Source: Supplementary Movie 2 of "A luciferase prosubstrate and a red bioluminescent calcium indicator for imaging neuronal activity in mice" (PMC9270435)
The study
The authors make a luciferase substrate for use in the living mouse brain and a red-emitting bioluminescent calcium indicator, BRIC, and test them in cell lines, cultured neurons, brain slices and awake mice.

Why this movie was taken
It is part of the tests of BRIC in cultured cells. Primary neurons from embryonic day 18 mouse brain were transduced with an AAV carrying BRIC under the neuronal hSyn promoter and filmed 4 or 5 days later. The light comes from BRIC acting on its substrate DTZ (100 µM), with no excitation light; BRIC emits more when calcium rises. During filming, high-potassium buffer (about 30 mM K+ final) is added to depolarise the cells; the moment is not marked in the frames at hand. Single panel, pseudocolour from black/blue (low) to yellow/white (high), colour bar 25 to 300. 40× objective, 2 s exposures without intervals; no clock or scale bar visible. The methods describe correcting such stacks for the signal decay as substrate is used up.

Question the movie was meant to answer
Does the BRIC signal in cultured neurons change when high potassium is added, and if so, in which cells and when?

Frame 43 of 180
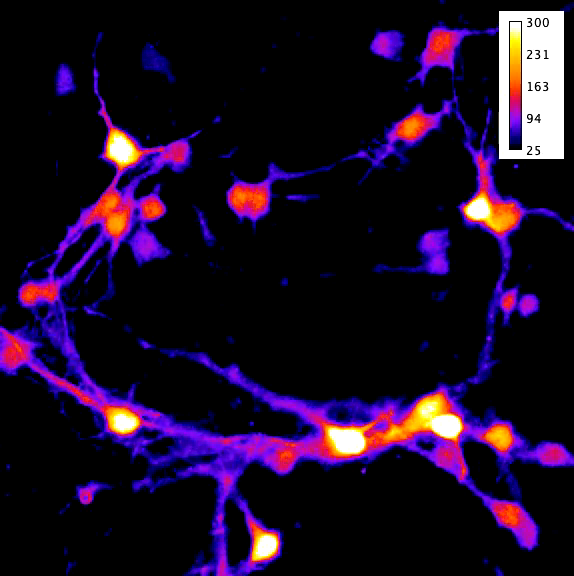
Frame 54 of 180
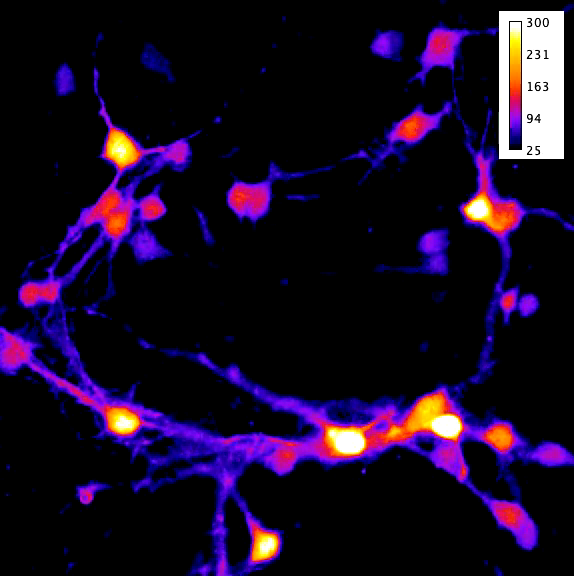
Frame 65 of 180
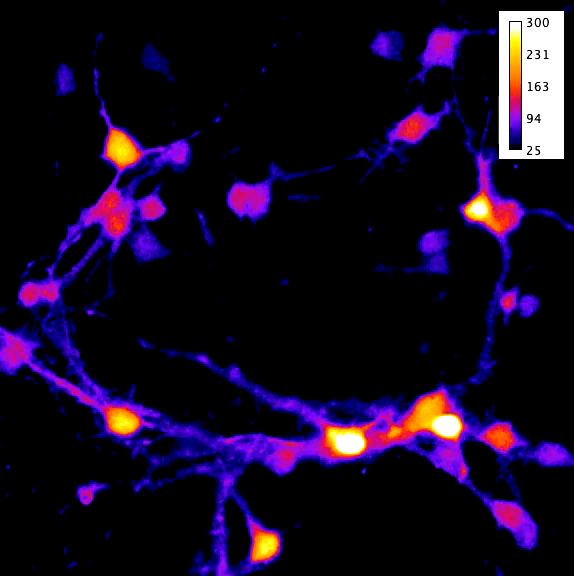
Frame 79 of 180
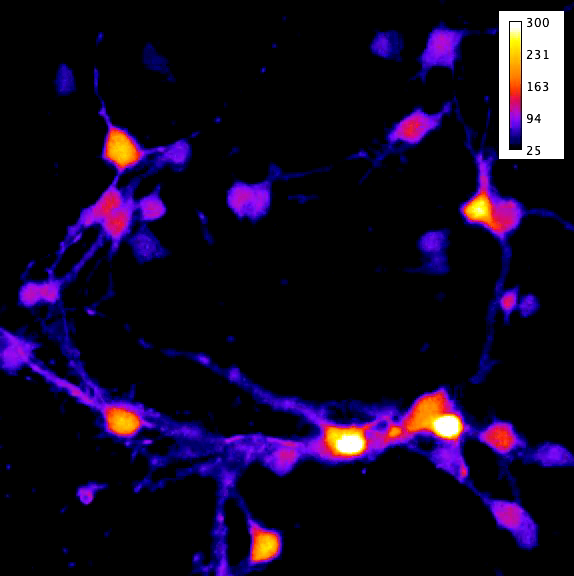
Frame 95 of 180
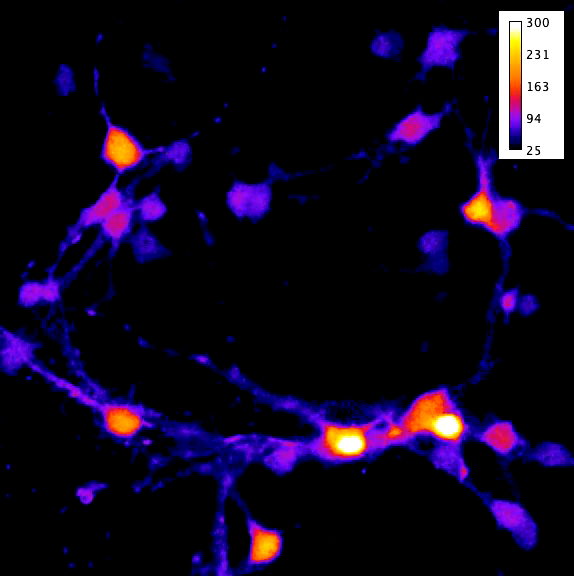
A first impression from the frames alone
Two neighbouring swellings on one neurite have opposite fates. Seen: around frames 43-57 both swellings are visible on a continuous process and look broadly similar. The one farther from the bundle then becomes a compact spot that brightens through about frame 159 and stays bright, while the nearer one broadens and fades toward the detection floor. Loss of substrate or a shared decay correction should not push adjacent parts of one process in opposite directions. Inference: the bright bead may have pinched off and kept calcium or sensor, or gained sensor squeezed out of the thinning stretches, while the other stays open to the shaft and follows its fade. The nearer swelling could also be a crossing of two processes.

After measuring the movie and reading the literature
One neurite bead brightens while its neighbour fades
After high potassium, one swelling on a thin nerve-cell process becomes a bright isolated bead while the thread around it vanishes and the next swelling fades like most of the culture; the contrast is real in this one pair, but whether the bead gained sensor or kept calcium cannot be told from this movie.

The tests that would settle the cause, a calcium-insensitive marker in the same neurites or the raw unclipped stack, could not be run. What follows concerns one pair of swellings in one movie.

High potassium lights up the culture at frame 33, and most of it then fades. The two swellings do part ways. The outer one's peak rises from about 55 to 90 units above the display floor between frames 57 and 176; the inner one's falls from 61 to 23. Their ratio goes from 0.72 to 2.16. The authors describe rescaling whole frames by a shared decay, and a shared factor cannot create that. Drift is at most 0.05 pixel and the bead's transverse width is steady, so focus is not the reason.

The outer swelling is the exception. Of 138 neurite maxima, 9 rose in peak by more than 1.1x, 11 were flat and 118 fell; it ranks first and the inner one 107th. By core light only 4 rose. An earlier census had masked the target and is withdrawn.

Total light across the outer swelling is flat after frame 51, 6,505 against 6,493, which first suggested simple condensation. A fit with a shaft baseline spoke against that: the bead's core size barely changes, and its excess over the shaft grows 2.1-fold as the shaft disappears. The inner swelling does not broaden. It lies where a thick process becomes thin and may be a branch or taper.

The best account is beading of the thin process, with sensor-carrying cytosol draining from the threads into the bead. Light pooled over thread, bead and gap falls to 0.36, like the inner swelling (0.34) and shaft (0.41), counting the floor. Above the floor, however, it keeps 0.38 against 0.17 and 0.20, which leaves room for retained calcium. Among ten other brightening spots, box light stayed level in three, fell in two and rose in five, so conservation is not a general rule. Sensor gain and calcium retention remain inseparable.

The paper shows this field only at rest and just after stimulation and plots whole-cell averages. Twelve cells in the movie average 0.76 of baseline at +200 s against about 1.07 in Fig. 2g, so absolute trends deserve caution. The opened companion movies cannot test the finding.

Beads with persistently high calcium signal (PMC12502544) and swellings that differ in calcium (PMC9494812) are published. Only the setting is new: a contrasting pair within five minutes of high potassium. It is a modest caution against reading neurite brightness as calcium alone.

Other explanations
1. High calcium in a bead with little sensor gain (about 12%). For: bead excess x2.1 with nearly constant size; above-floor pool kept better than neighbours. Against: both flanking threads vanish, which calls for loss of cytosol or of calcium there too.
2. Decay correction or substrate loss as cause of the contrast (<2%): shared factor cancels in the ratio. Absolute rise is less safe: 12 cells averaged 0.76 of baseline at +200 s against about 1.07 read from Fig. 2g; cells and scaling may differ.
3. Focus shift or drift (<3%): checks.
4. Inner swelling is a branch, crossing or taper, not a bead (about 50%, compatible with any cause): it sits at a thick-to-thin step.
5. A compact object or debris on the process, unmasked as the shaft dims (about 8%). For: near-constant core size. Against: its own peak rises, which unmasking cannot do.

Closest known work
Nearest: PMC12502544 (opened): NMDA-induced dendritic beading with persistently high GCaMP6s signal in beads of a subset of dendrites. Same: bright beads after depolarising overload. Differs: slices, NMDA, no pair compared.
PMC9494812 (opened): axonal swellings after fluid injury; 54% had raised calcium throughout, 18% for part, 28% never. Same: swellings differ in calcium signal. Differs: mechanical injury.
PMC7508847 (opened): calcium-rich spheroids after axotomy, over about 1 h.
PMC7886671 (opened, a check, review): rapid, partly reversible axonal varicosities under mechanical stress.
PMC6148003 (opened): neurite beading by calcium entry, blocked by nifedipine or EGTA; polybrene, hours.
PMC7711227 (abstract only): elevated-KCl protocols.
Left as new: only the setting, one contrasting pair within 5 min of about 30 mM K+ seen by bioluminescence.

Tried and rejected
Rejected: focus shift and drift; saturation; shared correction as cause of the divergence; broadening of the inner swelling; splices. Withdrawn: my first reading that the bead mainly shortens at constant light, because the baseline fit shows near-constant core size and growing excess; and my first census, whose mask hid the target. A field-wide width test had only 17-18 testable spots and was uninformative. Movies 1 and 3 cannot resolve neurites.

